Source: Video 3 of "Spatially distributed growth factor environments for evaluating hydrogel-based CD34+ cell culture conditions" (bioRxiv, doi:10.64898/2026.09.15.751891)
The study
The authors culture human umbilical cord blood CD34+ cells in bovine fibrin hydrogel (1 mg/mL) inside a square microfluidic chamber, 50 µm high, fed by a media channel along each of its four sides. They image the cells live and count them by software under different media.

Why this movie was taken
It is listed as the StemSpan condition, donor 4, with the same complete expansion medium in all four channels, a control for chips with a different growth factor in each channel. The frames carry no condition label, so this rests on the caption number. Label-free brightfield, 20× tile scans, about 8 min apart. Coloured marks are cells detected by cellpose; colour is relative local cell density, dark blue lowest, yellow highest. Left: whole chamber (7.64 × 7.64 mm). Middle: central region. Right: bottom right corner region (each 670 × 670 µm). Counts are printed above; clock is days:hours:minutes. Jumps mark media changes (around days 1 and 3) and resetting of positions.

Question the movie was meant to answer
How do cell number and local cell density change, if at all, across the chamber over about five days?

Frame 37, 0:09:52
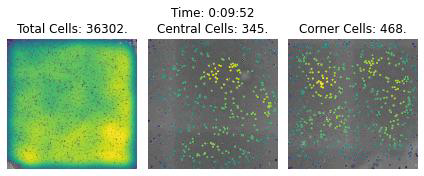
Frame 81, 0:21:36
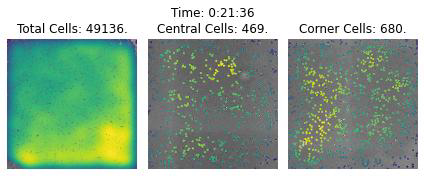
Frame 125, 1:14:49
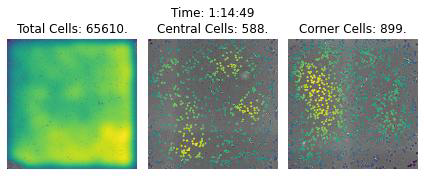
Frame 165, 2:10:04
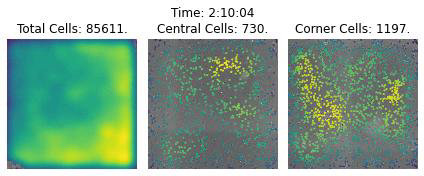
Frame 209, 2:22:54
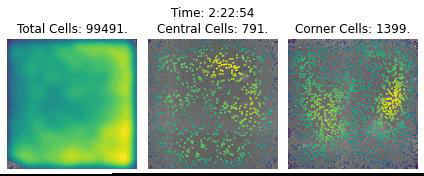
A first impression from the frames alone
Net growth is nearly linear, about 1,100 cells per hour for almost four days, although the population quadruples. The printed totals give about 1,100 cells/h from 0:05:36 to 0:21:36 (31,587 to 49,136), 1,190/h from 1:07:49 to 1:16:34, 1,070/h from 2:03:04 to 2:23:46 and 1,100/h from 3:08:37 to 3:21:27. Only then does the gain fall, to roughly 880 and 640/h. The notes treat this as relative slowing, but near-constant absolute output from a population growing about fourfold is a specific pattern. Inference: output may be set by a fixed number of cycling cells, as when each division leaves on average one cycling and one non-cycling daughter, or by a fixed rate of supply through the gel edges. Simple exponential expansion and logistic crowding fit less well. Rising losses or missed cells could mimic it.

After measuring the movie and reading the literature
Blood cells gain steadily for four days
In one gel chip, blood progenitor cells increased by roughly 1,100 per hour for nearly four days and then slowed, a near-straight curve the authors already plot and describe; why it is straight cannot be told from the movie.

The cause cannot be tested here: there is no seeding series, cycling marker or reliable lineage record. What can be tested is the shape of growth in one chip.

The first reader's numbers hold. From 339 of 353 printed totals, gain is 1112, 1219, 1095 and 1082 cells/h in four successive stretches and 699 after about four days. Meanwhile the per-cell rate falls from 2.6 to 0.5 %/h. When a step is allowed at each media change, a line fits frames 21-272 better than exponential, logistic or Gompertz growth on both the movie clock and an approximate figure clock. This went against my earlier reading. Without steps Gompertz is better, so the ranking depends on how the breaks are treated. Over frames 96-282 alone, without recovery frames and with a step, the models cannot be separated.

Several measurements limit the claim. The first five hours are flat. Gain rises at 18-25 h, although the first 18 h are well fitted by a line. The media changes bring a stall, a drop and then a fast recovery of 1875/h. The last total is stamped 5:00:24 in the movie but 4:14:12 in the paper. Two manually counted fields per time point suggest about 12% missing at the end; after that correction gain would rise between periods, not stay constant. The centre nearly stops while the corner continues.

The pattern repeats in 0 of 1 testable movie: the gradient chip is similar to 42 h, then plateaus. With about 0.6 times the cells it gained 0.49-0.62 times as much in 5 of 5 windows. That argues weakly against fixed supply and suits both proportional growth and a fixed cycling pool. At equal cell number it grew more slowly later than StemSpan did earlier, so crowding alone is insufficient. Medium differs, so neither comparison is clean.

Inference: number rises while per-cell rate falls with time, giving a nearly constant product. Maturation is plausible, since cells shrink and gradient-chip cells are CD235a-positive, but this chip was not shown stained.

The paper already plots the curve and says donor 4 StemSpan 'uniquely demonstrated a constant positive expansion rate'. Falling rates with accumulated inhibitors are modelled in PMC4562642. What remains is analysis of a published curve. Half and double seeding, in one medium with one verified clock, would separate the rivals.

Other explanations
1. Fixed pool of cycling cells, each division leaving one cycling and one resting daughter (15%). For: ~30,000 founders dividing every ~27 h give ~1,100/h (arithmetic); line to 18 h and preferred with steps; gain in two chips ranks with cell number, as this rival also predicts. Against: flat start, rise at 18-25 h, late fall, centre/corner divergence. Not excluded.
2. Nutrient or factor supply through the edges setting output (12%). For: edge-high density (Fig 4), centre slows while corner continues, gain almost independent of N from 30 to 96 h (exponent -0.13, 8 windows, with two windows at the recovery left out). Against: in 5 of 5 windows the gradient chip with 0.59-0.63 times the cells gained 0.49-0.62 times as much, where fixed supply predicts equal gain; but medium differs, so this is weak.
3. Cell entry through the edges (2%). Channels carry medium; Video 1 shows some texture in the channel late, direction not measured.
4. Miscounting or timing makes the straightness (16%). Manual/cellpose pooled ratios 0.97, 0.99, 1.11, 1.02, 1.07, 1.12 (6 times, 2 fields each). Scaling by them gives 985, 1015, 1216/h on the movie clock, 979, 1116, 1431 on the figure clock: gain could rise rather than stay constant or fall. A ~12% miss cannot hide growth at the day-1 per-cell rate.

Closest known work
Nearest: the source preprint (opened), same curve and 'constant positive expansion rate'; left over are the fits, the falling per-cell rate, the media-change steps and the clock mismatch, which are analysis, not a new phenomenon.
PMC4562642 (opened, passages): cord blood culture modelled with growth rates falling as secreted TGF-β1 accumulates. Same: rate falls as cells accumulate. Differs: fed-batch suspension, no constant absolute gain.
PMC9519589 (opened, passages): human erythroid/megakaryocyte progenitor lineages; symmetric expansion predominates in the first 3 generations. Bears against rival 1 over ~2.3 doublings, but other cells and medium.
PMC7504340 (opened, passages): mouse marrow progenitors in fibrin, about half the expansion in hypoxia; no continuous counts.
PMC5902472, PMC5549765 (found, not opened): microbial colonies.

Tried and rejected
My first draft said a Gompertz curve fits at least as well as a line on both clocks and that day 1 is exponential. A check went against both: with media-change steps the line wins, and the day-1 curvature comes from its last ~7 h. Both claims are withdrawn. Early fits in a check and the gradient fits over frames 130-180 and 288-376 in a check were corrupted by misread digits and are not used. Block-resampled intervals cover noise only, not the choice of window; curvature changes sign between blocks and is positive within frames 136-182 and 196-221, against a smooth slowing curve. Video 1 textured area rises from about 0.10 to 0.59: dense edge growth, but it saturates and cannot test linearity.

